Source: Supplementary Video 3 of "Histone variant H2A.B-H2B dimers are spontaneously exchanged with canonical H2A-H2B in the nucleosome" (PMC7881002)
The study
The authors reconstitute nucleosome core particles (NCPs) in vitro from recombinant human histones and 146 bp of α-satellite DNA. They compare canonical H2A with the variant H2A.B, which has a short, divergent C-terminal tail, to study nucleosome structure and histone exchange. An NCP normally holds two H2A-H2B dimers and one H3-H4 tetramer.

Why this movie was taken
It tests the role of the H2A.B C-terminal region, using a chimera, H2A-H2A.B(102-114), in which residues 98-129 of canonical H2A are replaced by residues 102-114 of H2A.B. Single particles lie on poly-L-lysine-coated mica in buffer (100 mM KCl, about 25 °C) and are imaged by high-speed atomic force microscopy in tapping mode. In this series, scratching by the probe is used to disrupt NCPs. There is no fluorescent label; the orange scale shows topography, brighter meaning taller. The file shows three representative particles, apparently one after another with title cards; the clock probably restarts for each. Field 80 × 70 nm, 0.4 s per frame, played at 2× speed; no scale bar.

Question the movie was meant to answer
How do the shape and the parts of a chimeric NCP change over time during scanning?

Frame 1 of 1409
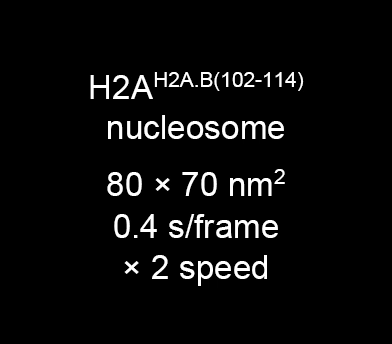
The system is a single nucleosome core particle, a histone octamer that bends 146 bp of DNA into about 1.7 left-handed turns. The H3-H4 tetramer organises the central DNA, and an H2A-H2B dimer on each side holds the flanking DNA toward the ends. Structural work on canonical nucleosomes shows that the H2A C-terminal region docks against H3-H4, and its tail lies close to the DNA, so this segment helps fasten each dimer to the tetramer and keep the ends wrapped. Those ends also unwrap and rewrap spontaneously, which briefly weakens the dimers' hold.

In the chimera, 32 C-terminal residues of H2A give way to 13 from H2A.B, while the histone fold stays canonical. Full-length H2A.B is known from other work to form looser nucleosomes that wrap less DNA. The experiment therefore asks whether this short tail alone is enough to loosen the particle, and in what order DNA and histones part when the probe adds mechanical stress. Height alone will report this: a compact core should stand well above bare DNA, but separated histones will carry no label of identity.

No nucleosome is visible yet, only a title card naming the chimera, so its starting state, wrapped or already partly open, is unknown.

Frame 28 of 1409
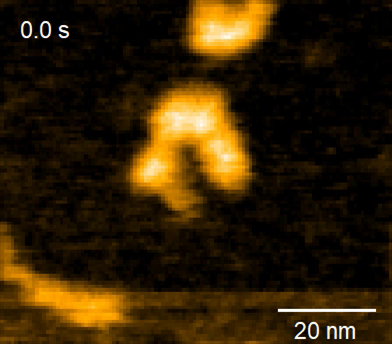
The chimeric nucleosome is already open at the first scan (0.0 s), so this record starts after the compact state has been lost. Instead of a disc about 11 nm across, the particle forms an arch roughly 24 nm wide, with a tall, broad apex and two arms, each carrying its own high spot. The simplest reading is that H3-H4 still bends the central DNA at the apex, while the H2A-H2B dimers have swung outward, still bound to the flanking DNA; height alone cannot prove these identities. A lower, thinner strand trailing from one arm is probably a DNA end stripped of histone.

Such opening would fit a shortened H2A tail that fastens dimers poorly to the tetramer, but adsorption to poly-L-lysine or earlier probe contact could also have spread the particle. A neighbouring particle, cut off by the field edge, is curved too, and the long, lower filament nearby is probably DNA with little or no histone.

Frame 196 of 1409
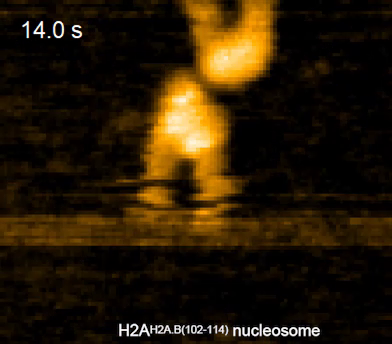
The chimeric nucleosome passes histone bodies between its DNA arms and core and lets one go, while a tall core keeps the DNA bent. One outer globule, probably an H2A-H2B dimer, stands off its arm by 0.4 s and stays beside it until 4.8 s; the arm left behind is low and thin, as expected for stripped DNA. The globule merges with the core at 5.2 s and is back at the arm by 6.0 s. At 6.4 s its place is empty and a free body lies on the core's far side; by 6.8 s a new high spot caps the apex, so the dimer was probably recaptured there. At 12.0 s the cap is gone and a free body lies near the field edge, the likely departure of this dimer.

The second globule sits at its DNA end at 11.6-12.8 s, then runs inward: it is halfway up the arm at 13.2 s, against the core at 13.6 s, and no longer distinct at 14.0 s, when the apex is again peaked.

The persistent apex fits H3-H4 gripping central DNA more firmly than the dimers grip the flanks. Because the probe is pushing, this shows mechanical weakness, not a spontaneous exchange rate.

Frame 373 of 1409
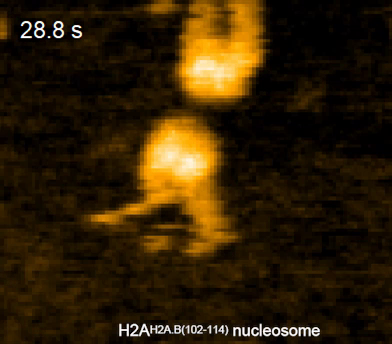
The chimeric nucleosome repeatedly releases and recaptures one histone body at its core, then loses it by way of a DNA arm. The body, probably the remaining H2A-H2B dimer, lies free at 15.2-15.6 s, up to about 20 nm from the core's centre. It then alternates between merging with the core (17.6, 18.4-19.2, 20.0-20.8 and 22.8 s) and standing beside it (16.4-17.2, 18.0, 19.6 and 21.2-22.4 s). Electrostatic attraction to DNA probably holds it without a proper seat against H3-H4; tip pushing could drive each move.

At 24.4-25.2 s a globule sits on the arm nearest that side of the core. By 25.6 s the arm is low and a free body lies beyond its tip; at 26.0 s it is near the field edge, and from 26.4 s none remains. Another body passed the opposite edge at 24.8-25.2 s, so identity is probable, not certain. In other high-speed AFM work, too, a dimer can rebind DNA before gliding away [PMC10823521].

The particle's summed height is now lower than at the start by about two free globules, so the core left is probably H3-H4 alone. Its low arms splay by 28.8 s, when one thin arm swings outward, as expected of DNA no longer held by histones.

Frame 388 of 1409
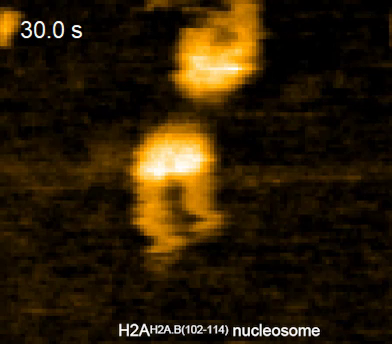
The stripped DNA ends of the chimeric nucleosome pivot about a histone core that keeps its grip. The arm that had swung outward at 28.8 s lies beside its partner again by 29.2 s, a single scan later, and by 30.0 s the two tips meet, leaving a low gap between them. Each arm is only about 15 nm long, well below the roughly 50 nm persistence length of DNA, so it probably swings largely as a stiff rod, hinged where it leaves the core. Thermal motion on a weakly holding surface, or a push from the probe, could drive this.

The meeting of the tips is not rewrapping: the arms stay low and the gap stays open, so the DNA has not returned to a compact histone surface. The core remains tall, its lobes shifting between scans without releasing a separate globule. That fits H3-H4 still bending the central DNA after the two dimer-like bodies have gone, though height cannot exclude some H2A-H2B in the core.

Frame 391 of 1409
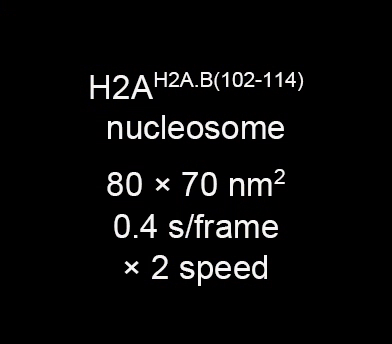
The first chimeric nucleosome's record ends without complete disassembly: at 30.0 s, its last visible scan, a tall core still joined two low DNA arms. The part that withstood about 30 s of scanning, and outlasted both dimer-like bodies, is best read as H3-H4 gripping the central DNA. Canonical particles in other high-speed AFM work behave alike: they usually lose H2A-H2B dimers first, and the remaining H3-H4 tetrasome is the longest lived [PMC10823521].

A title card with the same chimera and scan settings now separates the records, so its blank field is not a molecular event. The next particle should be an independent test. If it starts as a compact disc, the first opening step can be watched; if it is already open, loosening during reconstitution, adsorption or earlier scanning will remain hard to separate.

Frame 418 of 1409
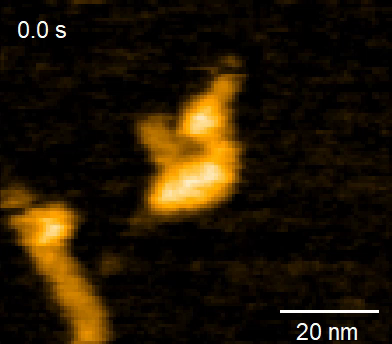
The second chimeric nucleosome is also open at its first scan, but lopsidedly. A tall, elongated core bends the DNA into a hook; one arm carries a separate tall globule about 8 nm across before tapering to a thin end, while the other is short and low, like bare DNA. The simplest reading is that H3-H4 holds the bend and one H2A-H2B dimer has moved away from it while still gripping flanking DNA. The other dimer may remain within the long core, or be missing.

Arms and core together trace roughly 45 nm, close to the 50 nm length of 146 bp, so little DNA can still be wrapped in a second turn.

Two open starts fit a weak dimer-tetramer junction, but the opening step was again missed, so surface spreading or earlier scanning remains possible. The neighbour, a nearly straight filament with one tall globule, is probably DNA that has lost its bending core but keeps some histone.

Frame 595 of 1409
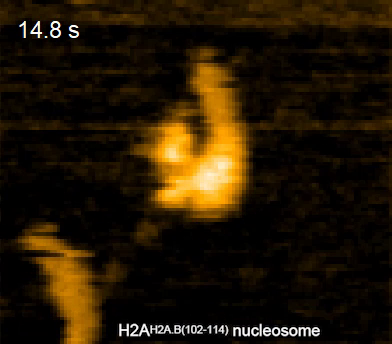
In the second chimeric nucleosome a histone body, probably one H2A-H2B dimer, crosses between the two DNA arms while the core keeps its bend. It sits on the long arm until 3.2 s, lies on that arm's inner side at 3.6 s, and is on the formerly bare short arm at 4.0 s. It is back on the long arm at 11.6-12.0 s and on the short arm again by 12.4 s.

The hairpin-like bend holds the arms about 10 nm apart, so a basic dimer could probably transfer by touching both DNAs without entering solution. Tip pushing may drive this.

The neighbouring DNA still carries its own globule at 4.0 s, so it did not supply that first crossing. That globule is itself loosely held: it leaves its DNA at 1.6 s, is back by 2.0 s, and is finally gone by 4.8 s. The chimera briefly grows taller in sum at 4.8-6.0 s, and a separate body touches the underside of its core at 8.8 s for one scan, so a neighbour-derived dimer may have visited. The core, probably H3-H4 with the other dimer, stays tall throughout.

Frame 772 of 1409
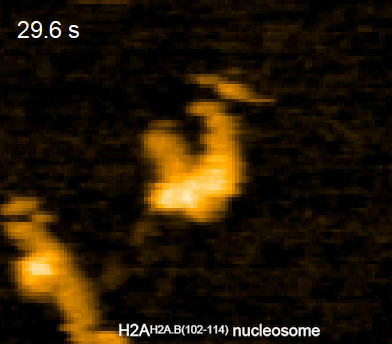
The second chimeric nucleosome hands a histone body to the neighbouring DNA, in steps that successive scans follow. At 17.2 s each arm carries its own globule and the core has shrunk, as if its second H2A-H2B dimer had slid out along the long arm. The short-arm globule is streaked at 19.6 s; at 20.0 s a free globule about 8 nm across lies beyond that arm; at 20.4 s it touches the neighbour's DNA end, and from 20.8 s it rides on that DNA, bare until then. The chimera's summed height drops by roughly one globule. Because the body passes free over the surface, this is release and capture, not direct DNA-to-DNA contact; tip pushing could drive it.

The long-arm globule moves toward the tip at 22.0 s, and a globule is on the short arm at 22.4-22.8 s. It merges with the core at 23.2 s, so this dimer was probably taken back, giving the elongated core seen afterwards.

The neighbour's body slides to the inner side of its DNA by 26.8 s, and a second body joins the outer side at 28.0 s, suggesting weak electrostatic attachment. The core still bends its DNA.

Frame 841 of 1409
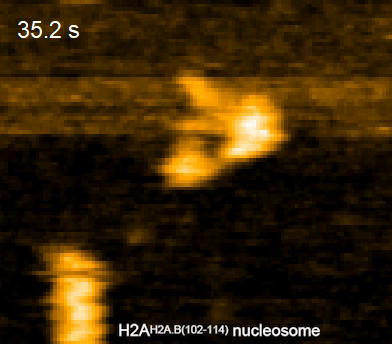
The second chimeric nucleosome holds a histone body loosely on its short arm while the core keeps bending the DNA. At 30.0 s a free globule lies just off the core, between it and the neighbour; at 30.4 s it is gone and a globule sits beside the short arm, next to a now compact core. The core may have shed and recaptured its own dimer, since the particle's summed height is about the same before and after. The inner of the neighbour's two bodies, last seen at 29.2 s, is a rival source.

The globule and core fuse into one broad body at 30.8-32.0 s, then stand apart from 32.4 s. The globule is probably H2A-H2B, reversibly held by DNA or by a loose contact with H3-H4.

By 35.2 s the core has moved roughly 12 nm and the globule less, widening the gap; a low bridge, probably DNA, still joins them. The long arm folds inward. Such a displacement probably reflects probe pushing.

The neighbour's globule shifts to its DNA end by 30.8 s and is tall again at 34.4-34.8 s. Serial high patches along that DNA at 35.2 s could be a histone dragged line by line or folded DNA; baseline jumps limit height comparisons.

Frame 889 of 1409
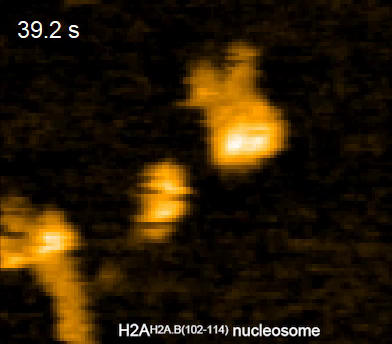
The second chimeric nucleosome now parts from a histone body, probably one H2A-H2B dimer, when its short DNA arm lets go. At 36.0-36.4 s that arm is stretched out, with the globule at its tip and a low DNA bridge to the core. By 37.2 s the core has closed in and only a faint link remains; at 37.6-38.0 s the link is gone and the low DNA opposite the globule has broadened. At 39.2 s this splits into two diverging arms, so the short arm has probably swung over beside the long one.

The globule barely moves as the DNA leaves, so the surface may hold it. Poly-L-lysine coating is positively charged and should grip DNA rather than a basic histone, so the dimer probably rests on thinly coated mica or by its acidic face. At 39.2 s it is streaked and about 7 nm clear of the core, as if pushed by the tip; recapture remains possible. The core, probably H3-H4, keeps both arms.

The neighbour's serial patches resolve into one globule by 36.0 s, favouring a dragged histone. A second tall body joins it by 38.0 s, probably the one that entered at the field edge at 37.2 s.

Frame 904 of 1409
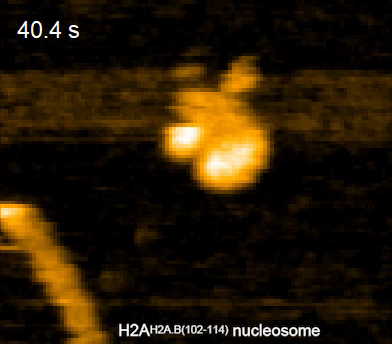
The second chimeric nucleosome probably recaptures the histone body it released, so the parting was brief. The globule still lies free at 39.6 s, its outline cut short as if it moved during the scan. By 40.0 s its site is empty and the core is broader, with streaks along the edge that faced it, suggesting the body has slid onto the core. By 40.4 s a compact, tall globule about 8 nm across touches the core near the base of the arms. This fits an H2A-H2B dimer drawn back by DNA charge, then moved around the core without docking against H3-H4; probe pushing could drive each step.

The neighbour is a rival source. It carries two tall bodies until 40.0 s, but only one high spot, at the field edge, remains at 40.4 s; the other may have left the field or crossed over.

The core, probably H3-H4, still holds two low, splayed arms, so this is reattachment without rewrapping.

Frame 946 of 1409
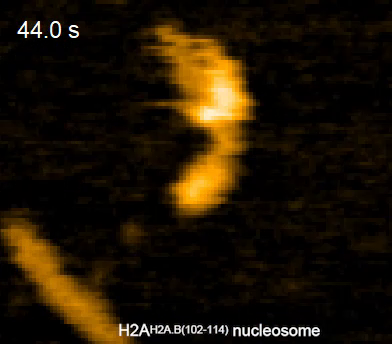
The second chimeric nucleosome opens from a hairpin into an extended chain, so its central histones no longer hold the DNA in a tight bend. At 40.8 s the globule leaves the arm base and an elongated high spot appears on the other arm, as if a dimer had crossed between DNAs. By 41.6 s that arm ends in a globule and the other, low arm has swung to the core's far side; at 42.8-43.2 s the chain is almost straight. The core, probably H3-H4, stays tall but must now hold fewer DNA contacts, so my view that it steadily keeps the bend needs limiting. Probe pushing may have broken them.

The bare arm then probably captures a loose histone: a free body lies about 16 nm from its end at 42.8 s, and at 43.6 s that body is gone, the arm carries a tall globule, and the particle's summed height has risen by about one globule. The free body first entered at 41.2 s, while the neighbour still carried a high spot, so it probably came from outside the field or was the neighbour's other body, unseen after 40.0 s. At 44.0 s the upper globule blurs into the core.

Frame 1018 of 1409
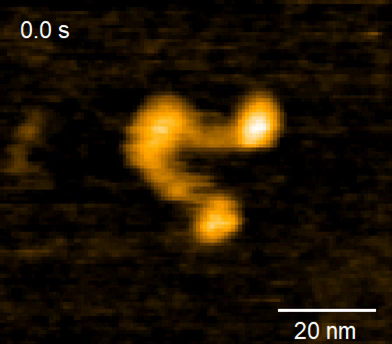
The second chimeric nucleosome ends with two histone bodies on re-bent DNA, after further exchange along both arms. At 44.4 s three bodies sit in a row. The one on the lower arm slides inward to touch the core by 45.2 s and is no longer separate at 45.6 s, leaving that arm long and low; it may have merged with the core or been thrown off. A body lies just off this arm's tip at 46.0 s and is on it from 46.4 s, a capture that lasts to the final scan. The globule on the other arm, about 13 nm from the core, is lost between 46.8 and 47.2 s, leaving that arm low. The near-straight chain was therefore transient: a tall core, probably H3-H4, again marks a bend at 47.6 s.

The third particle is a new molecule, and it too starts open. A broad bend, probably organised by H3-H4, joins two low stretches of DNA with a globule at each end, as expected of two displaced H2A-H2B dimers. They lie roughly 20 nm from the bend, somewhat beyond a dimer's usual DNA site, so they may have slid outward. Three open starts strengthen the case for loose dimer-tetramer contacts, but surface spreading and prior scanning remain alternatives.

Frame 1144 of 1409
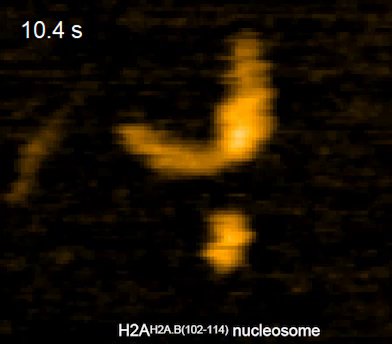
The third chimeric nucleosome loses its end-bound histone bodies one after the other, leaving a tall core on mostly open DNA. Both globules, probably H2A-H2B dimers, hold their places until 3.2 s. One is gone at 3.6 s, within a single scan, and its arm is then low and streaked, like bare DNA swinging under the tip. Free material lies beyond that arm at 4.0-5.6 s and a compact body at the field edge at 6.0 s; the particle's summed height falls by about one globule, so this dimer probably left rather than joining the core.

At 4.8 and 5.6 s the bare arm swings round to touch the remaining globule, closing a ring in which one histone body briefly bridges both DNA ends.

The second globule stays attached through 9.2 s. One scan later, at 9.6 s, the core has jumped about 15 nm while the globule has not moved, and the DNA lies clear of it. The DNA was therefore probably pulled off a dimer held by the surface. The core, probably H3-H4, now sits at a wider bend, and the DNA traces roughly 50 nm, near full length, so little remains wrapped. Probe force could cause both losses.

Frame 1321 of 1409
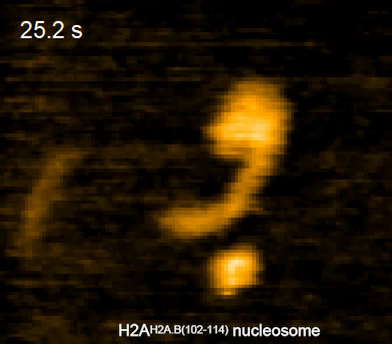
The third chimeric nucleosome's long DNA arm repeatedly touches and leaves the histone body it had lost, so my wording that it "loses" both bodies was too final. The arm lies against the globule at 11.6, 14.8-16.8 and 18.8-20.0 s and is clear of it at 12.8, 18.0, 22.4 and 25.2 s. The globule, probably an H2A-H2B dimer held by the surface, mostly stays within a few nanometres of its place. The DNA therefore comes to it, drawn by charge or pushed by the tip, and the contact is too weak to last.

Meanwhile the short arm seems to capture another histone. A second tall body appears on its end at 13.2 s, a body touches the field edge beside it at 13.6 s, and the end is tall again at 14.4 s. At 15.2-15.6 s the body lies near the core and by 16.0 s the two form one broad mass. The short arm fades by about 17.2 s, leaving a core about 16 nm across on a single low arm, so that DNA is probably folded or covered by histones, which is not proof of nucleosomal rewrapping.

A lobe projects from the core at 18.0-19.6 s and merges by 20.0 s; bodies passing alongside until 18.4 s make another arrival possible.

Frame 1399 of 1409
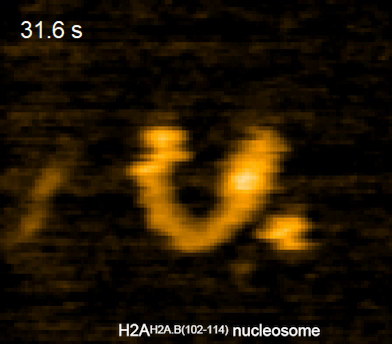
The third chimeric nucleosome unpacks its broad core into an almost fully extended DNA with histone bodies at separate sites. Until 29.6 s the core stays broad on one low arm; at 30.0-30.4 s it is streaked and smaller, as if loosening and shedding a body under the tip. By 30.8-31.2 s a narrower tall body, perhaps H3-H4, remains, with DNA reappearing beyond it, and at 31.6 s the chain forms a U whose other end carries a new, streaked body. The U traces about the full 50 nm of DNA, so the missing short arm was probably folded or covered, not lost.

The end-bound body may be a dimer shed by the core, or one of several free bodies passing at 29.2-30.0 s. The sharpest bend now lies in low DNA, so the core no longer clearly organises it; probe force or surface contacts may.

The surface-held globule is dragged off at 27.6 s, when streaks run from its site past the core, and a compact body lies about 30 nm away at 28.0 s, so its hold was only temporary. This body touches the core beside the arm at 28.8 s and lies close to it at 29.2 s without lasting capture.

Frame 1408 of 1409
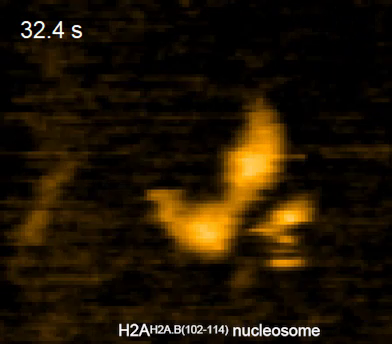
The third chimeric nucleosome shifts one of its histone bodies inward along the DNA. The body at the DNA end at 31.6 s is gone from there by 32.0 s, leaving a low, faint tip, and a tall body now sits on the same arm about 16 nm away; by 32.4 s it is at the bend. The neighbouring DNA stays bare and the free globule is still present, so sliding or hopping along the DNA, probably pushed by the probe, is simpler than exchange. The other tall body stays within about 3 nm of its place.

The bend now carries protein, so my view that it lay in low DNA held only briefly. Either body could be H3-H4. The free globule breaks into streaks at 32.4 s, as if dragged, without joining the DNA.

All three particles started open, and none visibly regained a compact form. In the companion canonical H2A record all three particles start as compact discs and stay so until each opens abruptly, within about 2-10 s; an H2A.B particle in its own record opens into an arch with bodies still on both arms. The comparison favours an open, dimer-bearing state conferred by the H2A.B tail, but scanning force and history before each record are not shown.

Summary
A nucleosome holds together because H3-H4 bends the central DNA while two H2A-H2B dimers, docked on H3-H4, secure the flanks. In all three chimeric particles this arrangement was already open at 0.0 s: a tall core, probably H3-H4, joined DNA arms, at least one carrying a separate globule, probably a dimer.

In particle 1, one globule left its arm by 0.4 s, capped the core from 6.8 s and was gone at 12.0 s. The other ran from DNA end to core (12.8-14.0 s), left and rejoined the core repeatedly until 23.6 s, and probably departed by way of an arm at 25.6-26.0 s; at 30.0 s the core still bent two low arms. In particle 2, a globule crossed between arms at 3.2-4.0 s, and another passed to the neighbouring DNA at 19.6-20.8 s. One came free at 37.6-39.6 s and was probably recaptured by 40.4 s. The chain was nearly straight at 42.8-43.2 s and bent again by 46.8 s; one arm lost its globule by 47.2 s. In particle 3, the end globules came off at 3.6 and 9.6 s. A broad core formed by about 17 s, probably with a captured body, and it spread into extended DNA with two separate bodies by 31.6 s. Charge attraction, surface contacts and probe pushing probably all contributed.

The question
The movie answers partly. During scanning, chimeric nucleosomes change among arches, hairpins and extended chains, while dimer-like bodies detach from the core yet often stay on DNA, move along it, or rebind before they are lost. A core usually stays on the DNA, and no particle visibly returns to a compact disc. Frame 1018 shows the three-body open form most clearly; frame 388 shows the surviving core with low arms, frame 841 a separated globule, and frame 1408 two bodies on extended DNA.

Companion records help. Three canonical H2A particles start as compact discs and open abruptly at about 10.0, 6.0 and 2.0 s; in two of them a histone body is off the DNA within one scan of opening, while in the third, bodies linger on DNA. A full-length H2A.B particle opens at 4.4 s into an arch with bodies still on both arms, the form seen here. So the tail probably favours an open state that keeps its dimers. The first opening step is not seen for the chimera, histone identities rest on height and position, scanning force is not shown, and three particles per type are few.

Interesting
1. Detached histone bodies transfer between DNAs. In particle 2 one globule was on the short arm at 19.6 s, free at 20.0 s, at the neighbour's DNA end at 20.4 s and on it at 20.8 s; an earlier crossing between arms (3.2-4.0 s) may have been direct handover. Confidence is moderate for transfer, low for mechanism, because the probe pushes. Test: tag H2B, add bare acceptor DNA, and vary force and salt; confirm in solution by single-molecule FRET.

2. The core may lose its bend without leaving the DNA. Particle 2 straightened at 42.8-43.2 s and re-bent by 46.8 s; particle 3 spread after 29.6 s. H3-H4 may hold DNA by fewer contacts, or slide; in other high-speed AFM work tetrasomes are long-lived and diffuse along the DNA [PMC10823521]. Confidence is low. Test: scan tetramer-only particles (H3-H4 on DNA) and a tagged H3, at graded forces.

3. Released globules rebind DNA or core without compaction (particle 1, 15.6-25.2 s; particle 2, 40.4 s). Charge capture may be separable from docking on H3-H4. Confidence is moderate for contact, low for mechanism. Test: compare canonical and chimeric dimers rebinding tetramer-DNA across salt concentrations, with FRET reporting docking.

